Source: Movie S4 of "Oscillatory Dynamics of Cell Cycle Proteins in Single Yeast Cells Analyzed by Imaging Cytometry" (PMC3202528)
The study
The authors use time-lapse fluorescence microscopy of unsynchronised, living budding yeast (Saccharomyces cerevisiae) to measure the level and location of 16 cell cycle regulators in single cells. Each strain carries GFP fused to the C-terminus of one protein; an untagged wild-type strain is the control.

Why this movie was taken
It is an example from the Net1-GFP strain. Net1 is a core subunit of the RENT complex, involved in nucleolar silencing and telophase exit, and is listed as a nucleolar protein. Green is Net1-GFP; grey appears to be phase contrast, overlaid in a single panel. Cells grew under a thin agar slab in synthetic complete medium with 2% glucose at 30°C and were imaged with a 60x objective. Standard recordings took one image every 5 min for up to 5 h; the interval between the 31 movie frames is not stated, and it is not stated whether this is a single-plane or z-stack recording (single-plane is likely). No clock or scale bar is visible.

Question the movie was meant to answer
How do the level and location of Net1-GFP behave over time in individual cells as they grow and bud?

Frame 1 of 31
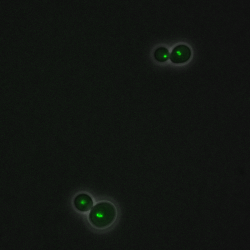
Net1-GFP marks the nucleolus, the part of the budding yeast nucleus built around the ribosomal DNA repeats on chromosome XII. From other work, Net1 binds the rDNA and anchors two partners there: Sir2, which silences the repeats, and the phosphatase Cdc14, which stays inactive while bound. In anaphase, phosphorylation of Net1 loosens its grip, and the freed Cdc14 reverses Cdk1 phosphorylation and drives mitotic exit. Net1 itself largely remains on the rDNA, so its signal should follow the nucleolus as it grows, is divided and is inherited. The movie asks whether its amount or location changes during this cycle.

Two pairs of cells are present, each a larger cell touching a smaller one, probably mother and daughter. All four bodies hold their own concentrated Net1 signal, so rDNA has already been shared out within each pair. The larger cells carry short, two-lobed signals, consistent with a folded or bar-like rDNA array; the smaller cells have a compact spot or a softer one, perhaps slightly out of focus. No Net1 bridge crosses either neck and no new buds are visible, so the pairs are probably in telophase or early G1, though cytokinesis cannot be judged here. The faint signal through the cell bodies may be mostly autofluorescence.

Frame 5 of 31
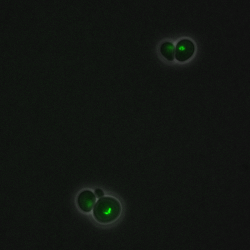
The lower pair has entered a new cycle: a small bud has appeared at the junction of the two cells, probably from the larger one, since mothers usually pass Start before their smaller daughters, though the attachment is hidden. In budding yeast, G1 cyclin-Cdk1 activity at Start triggers Cdc42-driven polarised growth, and haploids typically bud beside the previous division site. This supports the early G1 reading for this pair. The bud holds no concentrated Net1, as expected before a nucleus is delivered to it.

In the larger cell Net1 now forms a bent bar, and in the upper larger cell a small ring, fitting an rDNA array that folds and turns within the nucleolus. The smaller cells have grown; the upper one now tapers along its neighbour, but no separate bud body is visible there, so it has probably not yet budded. Net1 in the large lower cell blurred and then sharpened again while still unbudded, so this is most likely the nucleolus leaving focus, not Net1 being released or lost.

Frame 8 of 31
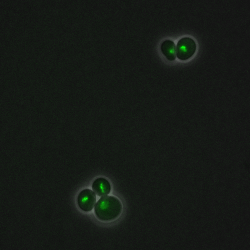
The larger lower cell has carried its new cycle into anaphase and delivered rDNA to its bud. The bud swelled steadily while still empty of Net1, and the mother's signal became a longer, beaded array reaching toward the neck, probably replicated and partly condensed rDNA. Net1 then appeared in the bud as a thin strand aligned with the mother–bud axis, leaving a softer patch in the mother beside the neck. From other work, the rDNA separates last, needing condensin and Cdc14 to compact and untangle it, so a stretched strand fits late anaphase. The neck also confirms that the larger cell made this bud.

The mother's haze is probably nucleolus out of focus; some loosening of Net1 cannot be excluded, but the sharp strand in the bud argues against wholesale release. The smaller lower cell remains unbudded, consistent with a longer daughter G1. The upper pair shows no distinct new bud, and Net1 there only shifts and drifts in focus.

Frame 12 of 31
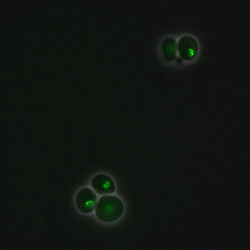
The lower mother and her bud have finished dividing the nucleolus and look like two separate cells. The stretched Net1 strand in the bud shortened into a compact body, then spread into a broader, loop-like one, as expected when rDNA recoils after segregation and the nucleolus re-forms for G1. The visible neck has gone and the new daughter has tilted against its mother, so cytokinesis and separation are probably complete. The mother's Net1 was hazy, sharpened into a beaded cluster, then dimmed again. It sharpened in the frame in which the upper pair blurred and its phase halos widened, so the focal plane really moved; this favours the nucleolus passing through focus over release of Net1, including for the earlier anaphase haze.

The upper pair has now passed Start in one cell: a tiny bud, empty of Net1, emerged beside the larger cell and sits at the junction, so the larger cell is the likelier parent, though the attachment is hidden. The taper of the smaller cell kept its outline until this bud appeared as a separate body, so it was probably not an early bud. The smaller lower cell has enlarged without budding, its Net1 changing from a ring to an arc, consistent with a turning rDNA loop in a long daughter G1.

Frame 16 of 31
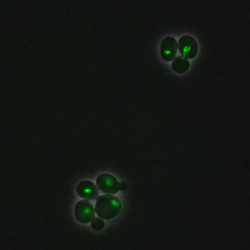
The large lower mother has run a second cycle and passed rDNA to another bud. This bud emerged at the three-cell junction and swelled without concentrated Net1. Matching Net1 arcs then appeared in bud and mother one frame ago, and the bud's has drawn into a compact bar while the mother's moved to her far side, as expected when sister nuclei are pulled apart in anaphase. Only the large cell fits as parent, since each neighbour has just started its own bud. Those two daughters have therefore passed Start at about the same time. The younger budded about seven frames after receiving her rDNA, but the older only after at least 13 frames and two buddings by her mother. Small size could prolong her G1, but she may also have been recovering from mounting under the agar.

In the upper group, Net1 forms a loop with a thin tail reaching into the neck, identifying the larger cell as the parent. Its bud has no concentrated Net1 yet, so rDNA segregation is probably just beginning.

The large lower mother's Net1 sharpened before division, again favouring focus drift over release. Net1 stayed concentrated on the segregating rDNA throughout this division; its level cannot be judged from display brightness.

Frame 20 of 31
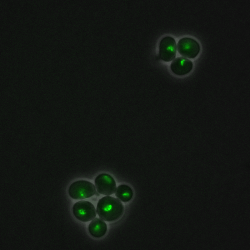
Three cells have shared their rDNA with their buds in this interval, and all three kept Net1 concentrated on it. In the upper group, the tail in the neck resolved into separate bars in mother and bud; the bud's bar shrank to a dot, then opened into a hook. One lower daughter stretched a Net1 strand through its neck, which broke into two short bars by the next frame. Its own half then spread into a beaded cluster. This sequence fits slow-to-separate rDNA being pulled apart, compacted by condensin, then relaxing as the nucleolus re-forms for G1.

The other lower daughter's Net1 blurred on both sides of the neck, then sharpened in the bud. Since the other two divisions stayed sharp, defocus is likelier than release.

The large lower mother, back in focus, shows a beaded cluster, while her newest daughter has enlarged without a clear bud. In the upper group, a faint bump on the other cell may be its first bud.

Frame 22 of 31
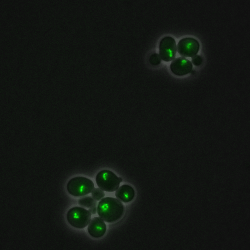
A wave of cells has passed Start, and most of the new buds have formed within this short interval. In the upper group, the earlier faint bump has swelled into a clear first bud. The mother has probably budded again beside her recent daughter, and that daughter may bear a tiny bump only about five frames after her rDNA arrived. She was no larger at birth than the newborns of the lower group, so a head start in size does not explain such an early bud. In the lower group, several buds are filling the central gap and probably pushing the cells apart, though their parentage is unclear, while the top cell has a small bud on its outer side. The two smallest cells, also the youngest, have not clearly budded, fitting a daughter G1 that depends on growth.

None of the buds holds concentrated Net1, while the parents keep it in rings, hooks and short bars. So rDNA stays with the parental nucleus as the bud grows, awaiting anaphase. The top cell's hazy Net1 resolved first into a ring, then a hook, favouring refocusing over release and rebinding.

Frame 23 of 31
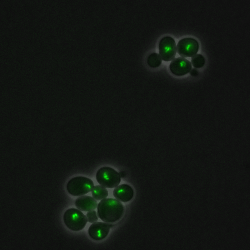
Two lower-group cells have probably reached anaphase, and their rDNA segregation reveals which buds belong to them. The elongated cell has brought its Net1 bar up to the neck, and a compact Net1 spot now lies just inside the adjoining bud, so part of its rDNA has crossed. The large mother is probably the parent of the neighbouring central bud: that bud has gained a broad Net1 haze while her beaded ring has become a soft patch near her edge. An out-of-focus nucleolus on each side would explain this, and the elongated cell's sharp signals argue against release as a general step, though partial release here cannot be excluded.

The other cells are earlier in the cycle. The third central bud, probably from the lower-left cell, still lacks concentrated Net1. In the upper group, the tentative bump has grown into a clear bud, confirming that the newest daughter passed Start soon after birth. The bottom cell may also be starting a bud, leaving one small cell clearly unbudded.

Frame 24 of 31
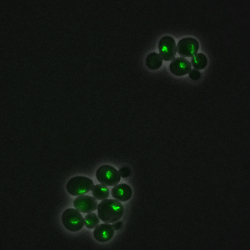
The lower-left cell and one upper cell have joined the anaphase wave, while the elongated cell has finished pulling its rDNA apart. In the upper group, Net1 stretches as a continuous strand from the parent through the neck into its bud, the sister rDNA arrays probably being still linked or not yet fully compacted. This identifies the parent and supports the idea that the mother budded again beside her recent daughter. The lower-left cell now has one Net1 bar and its bud another just inside the neck, confirming that parentage. The elongated cell's Net1 has left the neck and its bud's has moved to the far side, as expected when the spindle drives sister nuclei apart.

The large mother's Net1 has sharpened into a bright, branched body while her probable bud stays hazy. Refocusing of her nucleolus is likeliest, though re-concentration after division cannot be excluded. The bottom cell's bud is now clear and still without concentrated Net1; the small right-hand cell remains unbudded.

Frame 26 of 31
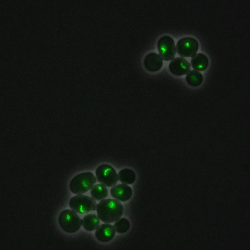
Three divisions of this wave have now pulled their rDNA fully apart, and Net1 shows it being compacted as the sister nuclei reach opposite ends. In the upper group, the strand through the neck parted: Net1 went hazy in the parent while forming a short bar in the bud, then became a compact dot far from the neck on each side. The lower-left cell and its bud likewise moved their bars away from the neck, and the parent's shortened. This fits condensin-driven shortening of late-segregating rDNA.

The large mother's Net1 has opened into a beaded ring, probably a nucleolus re-forming for G1. Her daughter's haze has sharpened into a bar, favouring refocusing, though re-concentration remains possible. The elongated cell has tilted away from its daughter, suggesting separation.

In the upper group, the newest daughter's bud has gained a faint Net1 haze while her own bar lies near the neck, so its rDNA is probably crossing. Three other buds have swelled but remain empty of concentrated Net1, and the small right-hand cell is still unbudded.

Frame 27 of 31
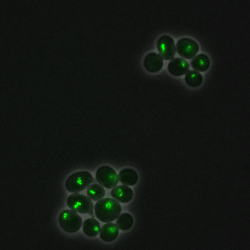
Two more cells have moved their nuclei to the bud neck and are probably entering anaphase. The top cell of the lower group had a sharp Net1 hook well inside it; that signal now sits as a soft patch against the neck, while the bud has no concentrated Net1. The bottom cell's Net1 has also broadened and shifted toward its empty bud. In other work, dynein and Kar9-dependent forces position the nucleus at the neck. Both blurs could be the nucleolus leaving focus as it moves; partial Net1 loosening remains possible.

In the upper group, the newest daughter's bud now holds a sharp Net1 bar where there was haze, confirming that rDNA has crossed. The upper-left cell keeps a bar, its large bud still empty.

Cells that divided earlier are probably re-forming G1 nucleoli: the lower-left parent's Net1 has become a beaded cluster, and the upper mother's compact dot a softer streak. The unbudded right-hand cell's spot has opened into a loop, more likely by refocusing or rotation.

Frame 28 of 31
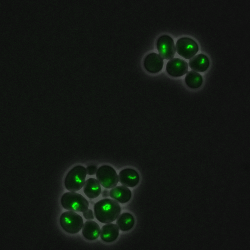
Both cells that had brought Net1 to the neck have now sent rDNA into their buds, confirming that they were entering anaphase. The top cell's bud, empty before, holds a sharp Net1 bar well inside it. The parent's remaining Net1 is a dim patch that has left the neck. The bottom cell and its bud each carry a bar away from the neck, so segregation fell between frames and no strand was caught. The concentrated Net1 in both buds argues against complete release, and the top parent's dimness is probably defocus.

Other lower-group cells have passed Start. Three small buds without concentrated Net1 are visible: one probably from the elongated cell, one from the cell below it, which already tapered there, and one perhaps the small right-hand cell's first.

In the upper group, the upper-left cell's Net1 now extends softly toward the neck, but its large bud remains empty, so rDNA crossing is not yet visible. The newest daughter's bud keeps a blurred signal farther from the neck, consistent with continued separation.

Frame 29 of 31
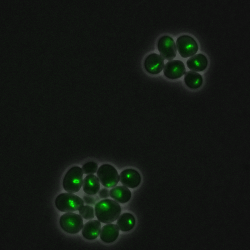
The upper-left cell has now segregated its rDNA: its large bud, empty of concentrated Net1 one frame ago, holds a long, sharp bar, while the parent keeps a soft patch at the end away from the neck. Opposite movement of the two signals fits anaphase spindle elongation. The bar is probably not yet fully compacted, because two buds that received rDNA earlier, those of the top and bottom cells, have just shortened their bars into compact spots, as expected from condensin-driven compaction.

The top parent's dim Net1 has sharpened along the cell edge, supporting defocus. The bottom parent's Net1 has instead become a faint haze; its daughter stays sharp, so defocus is likeliest, though partial loosening cannot be excluded.

The three small buds have grown, and a fourth has appeared in the central gap, probably from the large mother, though its attachment is hidden. None holds concentrated Net1, so these cells have passed Start but not yet segregated rDNA.

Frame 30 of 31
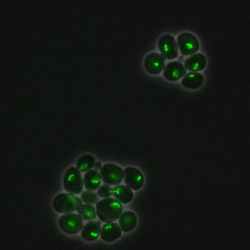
Three of the lower buds that were empty one frame ago now receive rDNA, so their parents have entered anaphase, and Net1 identifies each pair. The small right-hand cell, in its first division, sends a Net1 strand from a forked mass through the neck, fitting rDNA arrays still being pulled apart. The elongated cell's ring has become a bent bar away from its bud, which holds a soft patch near the neck. The cell below it now shows only haze while its bud gains a diffuse spot, so that parentage is likely but less secure. The central bud has swelled without concentrated Net1.

In the upper group, the upper-left cell's daughter has shortened its long bar to a dot, supporting rDNA compaction after segregation. The bottom parent's haze resolved into beads while its daughter's spot blurred, favouring focus change over Net1 loosening.

Tiny Net1-free buds, one in each group, suggest further cells passing Start; their parents are unclear.

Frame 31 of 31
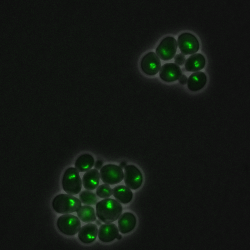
The small right-hand cell has finished pulling its rDNA apart in its first division. The Net1 strand through its neck is now two separate bars, one in the bud and a brighter one in the parent, so the sister arrays have probably resolved. The elongated cell's bud shows a sharp curved bar where it had a soft patch, confirming rDNA delivery. The cell below it has regained a beaded bar while its probable bud has blurred; these opposite changes favour focus drift over release. The large mother's Net1 is now a compact mass, but her central bud still lacks a concentrated signal.

In the upper group, the upper-left cell's daughter has opened its dot into a beaded ring, consistent with rDNA relaxing as a G1 nucleolus re-forms.

More cells have passed Start, with new Net1-free buds in both groups. Across the movie, Net1 stays largely nucleolar through repeated divisions, though brief partial loosening cannot be excluded. Its level cannot be followed, because the display clips the brightest nucleoli and does not keep a dependable scale from frame to frame.

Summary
Net1-GFP marks the nucleolus, the nuclear region built around the rDNA. In other work, Net1 holds the phosphatase Cdc14 there until anaphase (PMC7822594). Here it shows each cell passing its rDNA to a bud. Buds emerge and swell without concentrated Net1. The parent's signal then reaches the neck, sometimes crosses as a strand, and separates into bars that shorten to dots and reopen as loops or beads. This fits late rDNA segregation, condensin-driven compaction and nucleolar re-formation in G1.

The four starting bodies became about 21, not counting the tiniest buds. The large lower mother's buds appeared around frames 5, 13 and probably 21–22, and rDNA was first seen in them around frames 8, 15 and probably 23. The upper group started later, first segregating its rDNA around frames 16–17. New buds appeared in a wave by frame 22, with segregations through frames 23–31. The interval is not stated. About 10 min per frame would give that mother a plausible 70–80 min cycle and fit a 5 h recording, but this is inferred; 5 min would imply improbably fast cycles.

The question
The movie largely answers the location part but not the level part. Net1 stays concentrated in the nucleolus while cells grow, bud and divide. It is absent from young buds (frames 16, 23), appears there when rDNA is delivered (frames 8, 15, 17, 24, 28, 30–31), and then persists in both cells. No cell line loses its signal. The level cannot be read from brightness: every frame reaches the display maximum, the brightest nucleoli are clipped in later frames, and frames 8–11 are shown about 20% brighter overall. A steady level and a modest cycle-linked change would look alike. Brief hazes, several near anaphase (frames 23, 28–30), most likely reflect nucleoli out of focus: other divisions stayed sharp, and the phase halos themselves change in frames 11 and 14. Partial loosening of Net1 cannot be excluded, and Cdc14 release is not visible here.

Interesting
First, the nucleolus changes shape in a repeated order: strand or bar, dot, then loop or beads (frames 17–20, 24–27, 28–31). In six buds followed, Net1 shortened to about 35–75% of its length within one or two frames of first being seen there, and it lengthened again in the five that stayed sharp. These dots are among the shortest signals in the movie. In other work, rDNA condenses into short lines or clusters after anaphase onset and is dispersed in G1 (PMC6721496), so the order could report compaction and then relaxation. A bar turning end-on would also look like a dot. I am fairly sure of the order and less sure of the cause. Z-stacks with a spindle marker and a conditional condensin mutant would test it.

Second, daughters differ in how long they wait to bud. Five born during the movie budded about five to nine frames after receiving rDNA, whereas the two smaller starting cells took at least 13 and 19. Birth size does not sort them cleanly: the smallest newborn waited longest of the five (about nine frames), but one nearly as small budded after about five. Size control at Start, a daughter-specific delay through Ace2 and Ash1 (PMC2756959), or slow recovery of the starting cells after mounting could contribute; confidence is low with so few cells. Measuring birth size and Whi5 nuclear exit in many daughters, with and without Ace2, would test it.

Third, the large mother often holds a broad, bright Net1 mass, about 1.3–2.3 times the signal of other sharp nucleoli in the same frames (5, 7, 20, 28, 31), and she is also the largest cell. Her nucleolus may scale with cell size, or reflect age or extra rDNA copies. Confidence is low because focus varies and the display clips. Three-dimensional Net1 measurements, bud-scar counts and rDNA copy number would separate these.

